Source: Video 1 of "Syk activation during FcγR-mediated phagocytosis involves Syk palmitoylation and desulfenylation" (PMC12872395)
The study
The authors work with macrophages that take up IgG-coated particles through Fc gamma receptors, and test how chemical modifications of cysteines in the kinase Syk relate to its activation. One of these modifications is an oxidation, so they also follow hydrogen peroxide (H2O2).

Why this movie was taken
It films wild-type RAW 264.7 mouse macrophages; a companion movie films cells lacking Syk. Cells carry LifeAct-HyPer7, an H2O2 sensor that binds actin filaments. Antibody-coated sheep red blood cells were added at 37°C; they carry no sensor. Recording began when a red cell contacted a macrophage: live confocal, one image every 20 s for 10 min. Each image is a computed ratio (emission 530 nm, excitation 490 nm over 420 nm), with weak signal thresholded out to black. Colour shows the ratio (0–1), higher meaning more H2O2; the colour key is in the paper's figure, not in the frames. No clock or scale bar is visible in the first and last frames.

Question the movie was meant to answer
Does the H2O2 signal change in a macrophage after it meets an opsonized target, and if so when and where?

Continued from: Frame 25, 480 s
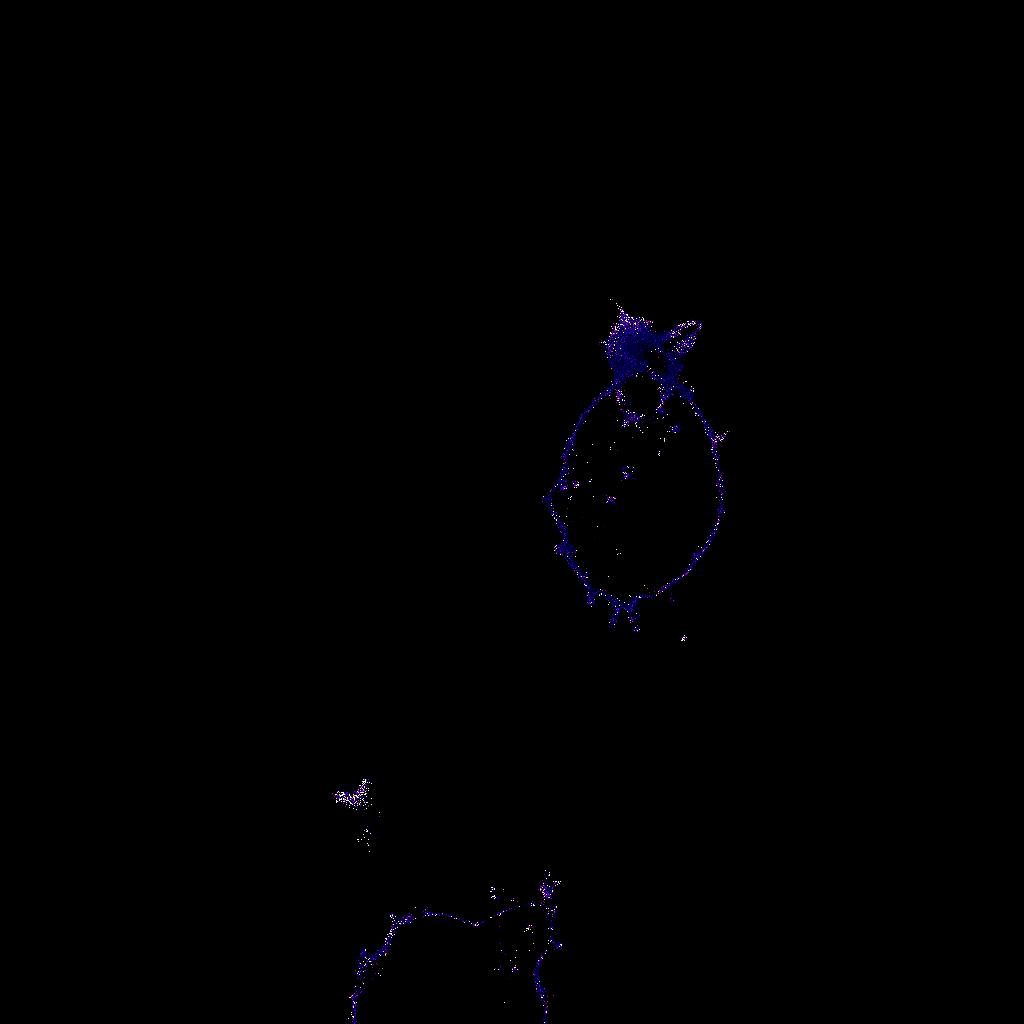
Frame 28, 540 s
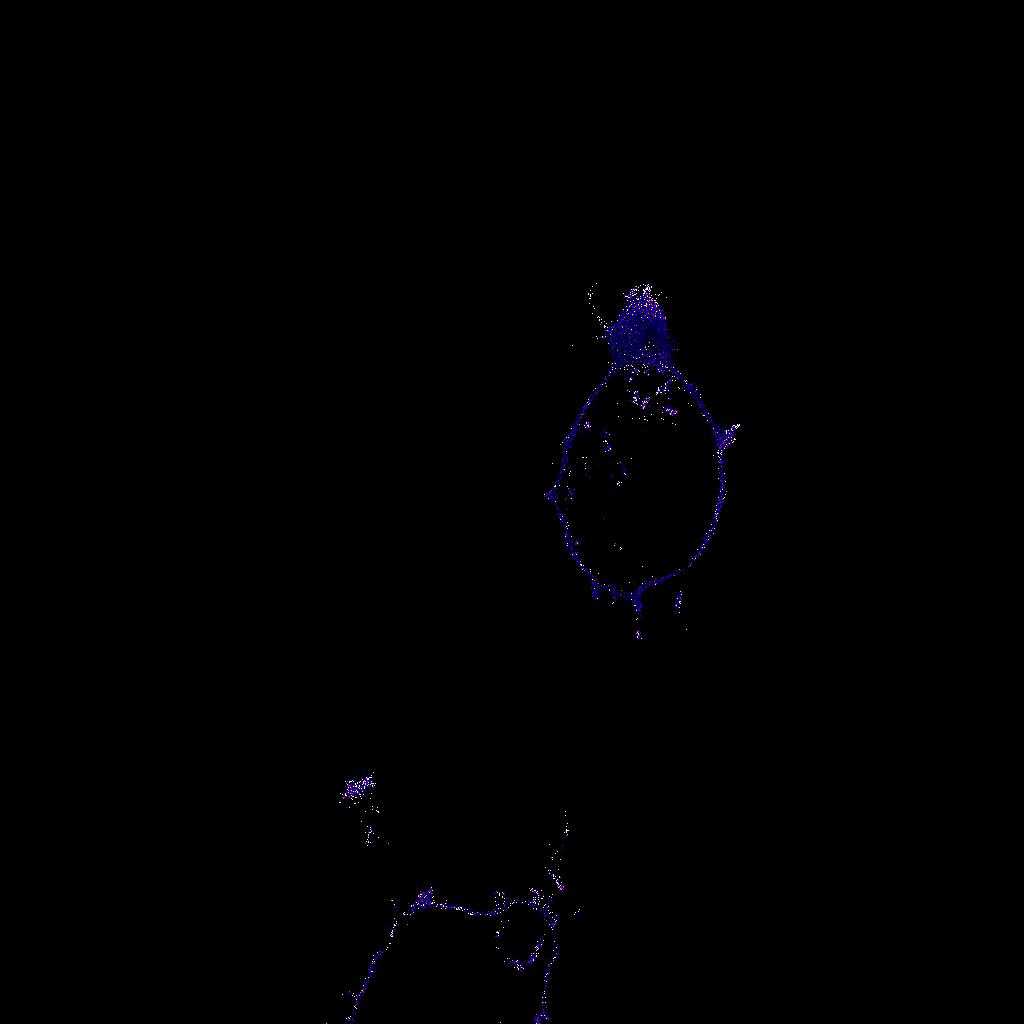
The macrophage consolidates its ruffling front while the phagosome beneath loses its clear outline. The side flap narrows to a tapering process by 500 s, is thinner at 520 s and has gone by 540 s, and the cap becomes one compact, actin-dense dome that lengthens outward by 540 s, probably through renewed branched-actin assembly. The phagosome shell is a fairly complete speckled ring of about its earlier size at 520 s; by 540 s only a smaller broken ring remains, its clear centre about a third narrower. Shrinkage is possible, but drift out of the focal plane is likelier for so large a change within 20 s.

The neighbour now shows a rounded, phagosome-sized compartment under its ruffling corner, outlined by sparse sensor; scattered patches lie there from 480 s. This could be a phagosome or macropinosome, so the neighbour may have been taking something up as well.

HyPer7 is high at the dome's newly extended tip (about 17%) and low in its body (under 2%). High values on the inner part of the phagosome shell rise from about 5% to 9% and then 12% between 500 and 540 s, which could reflect phagosomal H2O2. But a growing flank spike also reads high at its thin end, so sparse-sensor noise remains plausible.

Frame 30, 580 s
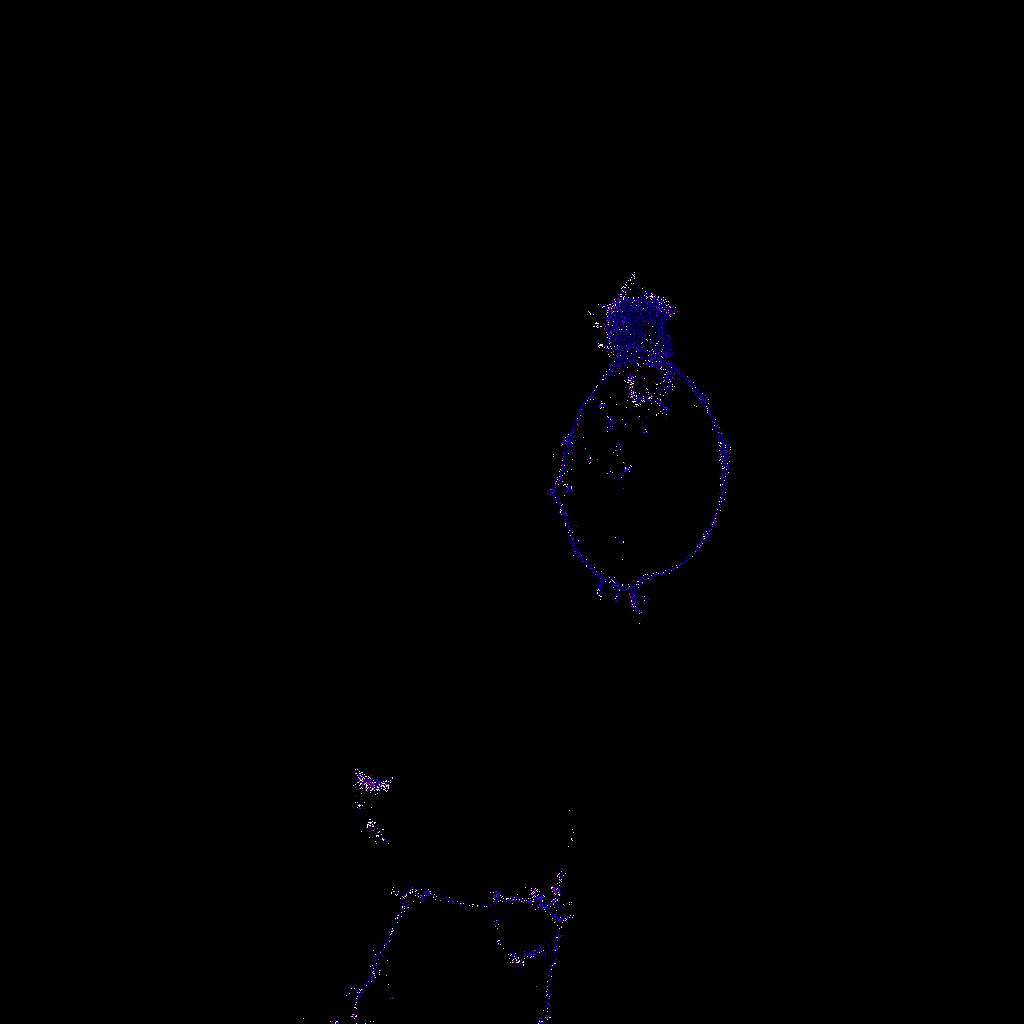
The macrophage keeps reshaping the actin over its phagosome: the dome's pointed tip broadens into a blunt, fringed front with one fine spike by 580 s, while the flank spike collapses back into the cortex by 560 s. This looks like continued protrusion and retraction, with no second cup. A narrow sensor-free slot lies inside the dome at 560–580 s, probably trapped fluid or a fold.

Beneath the dome, patches gather along the inner side of the small clear space at 560 s and form a ring around it by 580 s. The space stays at its reduced, 540 s size. The phagosome therefore probably remains and is now cut away from its middle, although real shrinkage or a new macropinosome is possible. The neighbour's compartment also persists, with an incomplete shell.

HyPer7 stays high along the small ring: about 12% of the shell reads high at 560 and 580 s, as at 540 s. This is the best hint yet of H2O2 at the phagosome, and NOX2 on its membrane could supply it. But the shell is thin, the dome's fringe reads similarly high and the sparse fragment near the neighbour higher. Actin-dense regions and most of the cortex remain low, so the movie shows local, fluctuating rises from cup closure onward rather than a cell-wide oxidative response.

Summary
IgG on a target engages Fc gamma receptors, and in other work Syk couples them to actin assembly and NOX2, whose superoxide becomes H2O2. LifeAct-HyPer7 reports that H2O2 near actin. At 0–80 s the whole macrophage probes with a neighbour-facing tuft while its cortex stays low in H2O2; actin begins to gather at the opposite pole at 60–80 s. From 100 to 140 s it builds a broad actin platform there. By 180 s arms meet around a sensor-free centre, presumably a red cell, and by 220–260 s an apparent phagosome lies inside while its actin coat thins. In other work FcγR cups around IgG-coated red cells take a similar 2–3 min (PMC7948798). Actin assembly then increases outside it, forming a cap by 320–340 s that ruffles until the end; a possible second cup at 420 s does not develop. HyPer7 rises most clearly at closure (160–200 s), then more weakly in the cap's outer part (320–340 s), briefly across a new lobe (440 s), at later protrusive edges, and along a small ring beneath the cap (540–580 s). Peroxiredoxins and sensor reduction could keep such rises brief and local. Most of the cortex stays low.

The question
Partly. The ratio changes once a cup is closing, but locally. The actin platform at 140 s is mostly low, so visible cup building precedes any clear rise. At 180 s about 20% of the closing cap reads high against under 1% of its base, and under 1% of the cap by 220 s with similar sensor coverage. Weaker rises return in the cap at 320–340 s and the lobe at 440 s, and the phagosome-like ring reads about twice as high from 540 s as before 520 s. No cell-wide rise appears. This fits local NOX2 output, but similar or higher values occur in the neighbour-facing fingers, the neighbour and a fragment without a recognizable target. The Syk-deficient companion cell shows broad actin lobes around a dip but no comparable closure in its 10 min, and far fewer high values (roughly 1–2%, against 4–7% in this cell). That gap is present from the first frame, in thin and dense regions alike, and the deficient cell also drifts upward. It may therefore reflect baseline or sensor brightness as well as uptake. The red cells are invisible, and one cell per genotype cannot show that Syk is required for the rise.

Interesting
1. The macrophage keeps a large ruffling cap over its phagosome for about four minutes after uptake. The neighbour-facing fingers regrow at 200–400 s, then retract, and the cell lengthens toward the cap. Uptake may have set a new front, or receptors may still be signalling to unseen targets. The shift is clear; its cause is uncertain. Labelled red cells and a Rac sensor would test this.

2. The phagosome's clear centre holds its size to 520 s, then appears a third narrower within 20 s, with a brighter-reading shell through 580 s. This could be renewed actin assembly ("actin flashing") with shrinkage and phagosomal H2O2, but focus drift or a new macropinosome is possible. Confidence is low. Fast z-stacks with a membrane marker would tell.

3. High ratios appear in newly extended actin, including the well-filled closing cap and the 440 s lobe, and fade within 20–40 s as those structures stay, while dense actin reads low. H2O2 could be made at protruding membrane. Sparse coverage alone does not explain the filled structures, but dim sensor or motion might. The pattern is clear, its meaning is not. H2O2-insensitive HyPer7 (C121S), intensity-matched analysis and NOX2 loss would separate these.

